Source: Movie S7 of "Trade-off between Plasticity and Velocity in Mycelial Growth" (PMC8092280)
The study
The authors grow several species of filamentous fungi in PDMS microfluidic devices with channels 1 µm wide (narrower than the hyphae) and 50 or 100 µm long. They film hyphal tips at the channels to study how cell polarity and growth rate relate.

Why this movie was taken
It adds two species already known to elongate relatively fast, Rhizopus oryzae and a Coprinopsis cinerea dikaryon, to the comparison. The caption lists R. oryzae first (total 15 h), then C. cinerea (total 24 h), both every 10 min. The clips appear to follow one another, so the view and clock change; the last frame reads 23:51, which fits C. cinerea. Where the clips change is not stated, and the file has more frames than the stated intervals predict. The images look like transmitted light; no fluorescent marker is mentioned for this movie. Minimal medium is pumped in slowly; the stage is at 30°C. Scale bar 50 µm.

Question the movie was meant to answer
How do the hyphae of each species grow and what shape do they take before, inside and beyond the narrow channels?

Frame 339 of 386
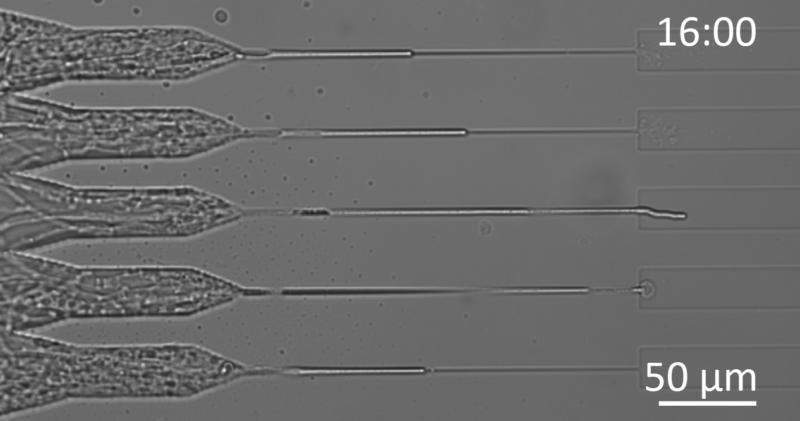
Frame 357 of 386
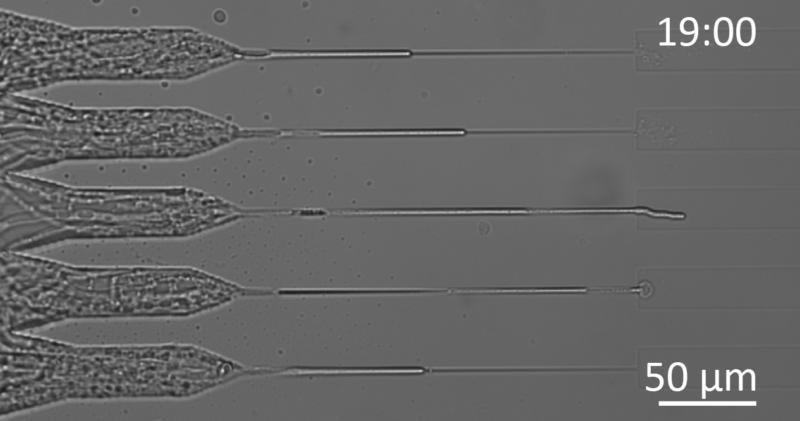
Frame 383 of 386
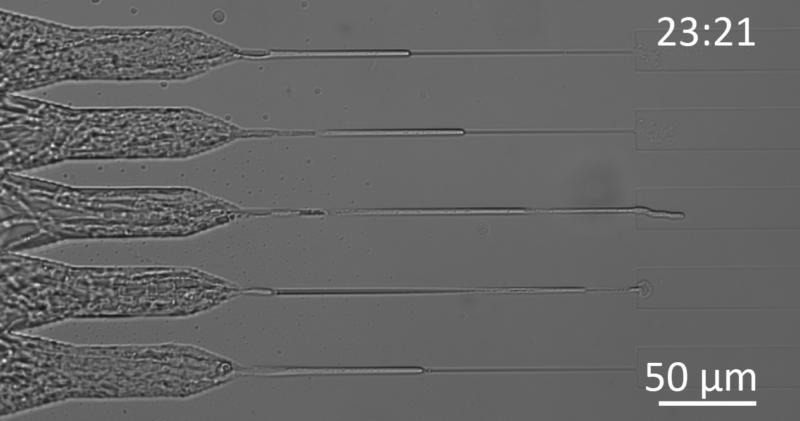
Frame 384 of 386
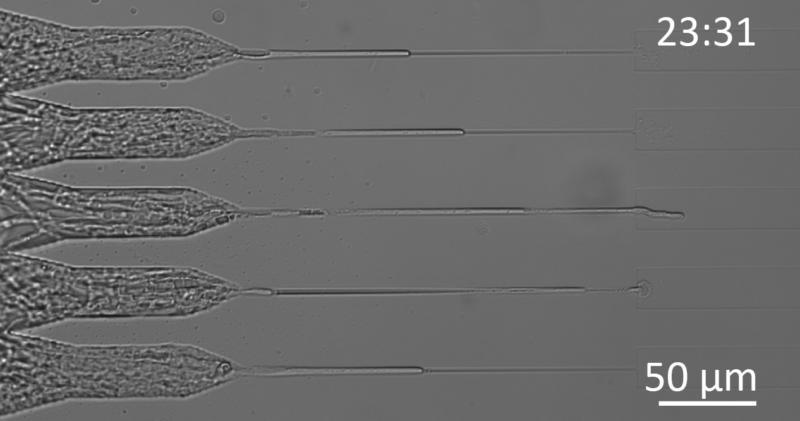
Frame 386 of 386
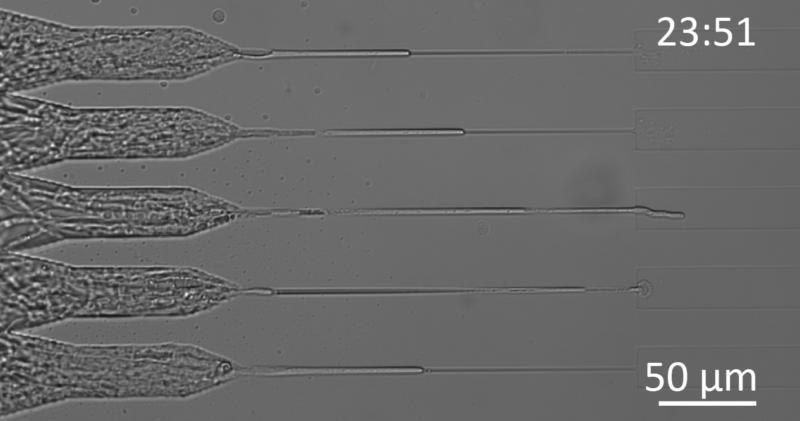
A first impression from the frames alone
Four confined C. cinerea tips stop almost together at different depths while the mycelium behind keeps growing. Frames: the third-channel hypha entered at about 07:50 and had left its channel by 09:40. The other three entered only at 09:30-09:40. All four stop within about ten minutes of each other, near 10:00-10:10: three at roughly 90-115 µm inside, one as a 26 µm tube outside. Funnels keep filling until about 13:00. Time spent in the channel differs by more than an hour, so arrest follows clock time rather than channel length or time under confinement. Inference: a shared change (oxygen, nutrient, flow, pressure, or a signal within a connected mycelium) stops tips committed to channels but spares those behind. Plugging of the device by arriving hyphae, which would cut exchange along the channels, would also fit.

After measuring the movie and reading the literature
Squeezed fungal tips stop; shared timing probably incidental
Four of five mushroom-fungus tips forced through hair-thin channels stopped within about 20 minutes of each other, but the fifth had stopped at least 30 minutes earlier, three of the four had entered at nearly the same time, and two measured tips just behind kept growing fast, so this one film does not establish a shared stop signal.

The claim of a shared stop needs replicate arrays, faster imaging and flow or oxygen data. None exists here, and two checks that could be made came out against it.

What is seen: five C. cinerea channels, one movie. Fronts tracked with stage jitter removed show 4 of 5 lead tips reaching their final position between about 10:00 and 10:20: three inside at 88, 116 and 95 um, one a 26 um tube outside. Slowing starts before the focus jump at 10:20.

First check against: the fifth tip, channel 4, was left out of the finding. It entered between 09:20 and 09:30 and had already stopped at 21 um by 09:30. Second: growth behind went on. Two free tips, in funnels 4 and 1, advanced at about 210 and 165 um/h between 10:10 and 10:30, which makes a device-wide shortage unlikely.

The three inside stops also cannot separate clock time from time inside, because those hyphae entered within about 15 minutes of each other and slowed over several frames (channel 1: 143, 141, 93, 41, 3 um/h). Only channel 3 argues for the clock. It entered near 07:50, ran at about 300 um/h, stalled 20 minutes at a mark in its channel, crept out and stopped about 30 minutes after emerging, which is a failure 'shortly after exiting' in the paper's terms.

What speaks against my own reading: no single time or depth rule covers all five tips. If tips typically survive an hour or more, four independent stops within 15 minutes would be rare (5% down to 0.3%); with 20-40 minutes they are 3-52% (post hoc, channel 4 ignored). The survival time is unknown. A local loss of exchange after the channels are sealed therefore stays possible; published work argues that occupied channels lose convective flow.

Elsewhere, N. crassa (S3) and R. oryzae show outlet events hours apart, though in other species and without tabulated stop times. C. cinerea has no second recording.

The paper reports these arrests, shows three of these channels and plots one kymograph falling to zero. It does not compare stop times. I therefore keep: 4 of 5 stops fall close together, most simply by near-joint entry plus individual failure; the cause is untested. The bar makes the channel 207 um long against 50 or 100 um in the text, so depths and speeds may be off twofold.

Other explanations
1. Device-wide change (oxygen, nutrient, temperature, pump), about 5%. For: 4 of 5 stops in about 20 min. Against: two funnel tips grew fast afterwards; channel 4 stopped earlier. 
2. Local change on the exit side or in the channels once hyphae seal them, about 12%. For: would act on channel tips and spare funnels; Baranger et al. argue occupied channels lose convective flow. Against: channel 4 stopped first, nearest the supplied side; C. orbiculare goes on with crowded funnels; Baranger saw new hyphae continue with all channels occupied. No flow or oxygen measurement. 
3. Followers squeezing the lead hypha at the funnel neck, about 8%. For: several hyphae pack the necks about 09:50-10:30. Against: channel 4 had stopped by 09:30 when its funnel was nearly empty. Causation not testable. 
4. Signal through a connected mycelium, about 3%. Connections not visible; neighbours keep growing. 
5. Focus or registration artefact, about 2%: fronts are flat after jitter correction and the same method follows moving fronts.

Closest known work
PMC8092280 (opened, source): same movie; reports these arrests, not their relative timing. 
PMC7481688 (opened, passages) is the nearest other paper: N. crassa and T. helicus in parallel microchannels; pauses at local narrowings like channel 3's stall, reduced flow in occupied channels, some hyphae stopping while others grow as density rises, quorum sensing suggested; no common stop time in the passages read. 
PMC11684722 (opened, passages): penetration slows with distance in 5 and 10 um channels; other species, wider channels. 
PMC8163874 (opened, passages): basidiomycetes in soil chips, cessation over days. 
PMC9239063 (abstract only): oxygen lowered around C. cinerea hyphae; a lead. 
Left as new: only the uncompared stop times in one movie (4 of 5 close together, 1 of 5 earlier), not a mechanism.

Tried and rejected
Frame-to-frame correlation in funnels as a growth measure was dominated by focus and jitter (blank area swings about -0.2 to 0.9); tips were read by eye instead. Front tracking without horizontal jitter correction was replaced. The outside-tip reading at frame 300 (23 um) is a false detection, no tube being visible there; the 09:30 reading of channel 2 sits on an old mark. No duplicate frames. The 15:30 event in channel 4 was not pursued; it looks like sudden ejection rather than growth (inference). Not possible here: finer time sampling, flow or oxygen data, replicate C. cinerea arrays.

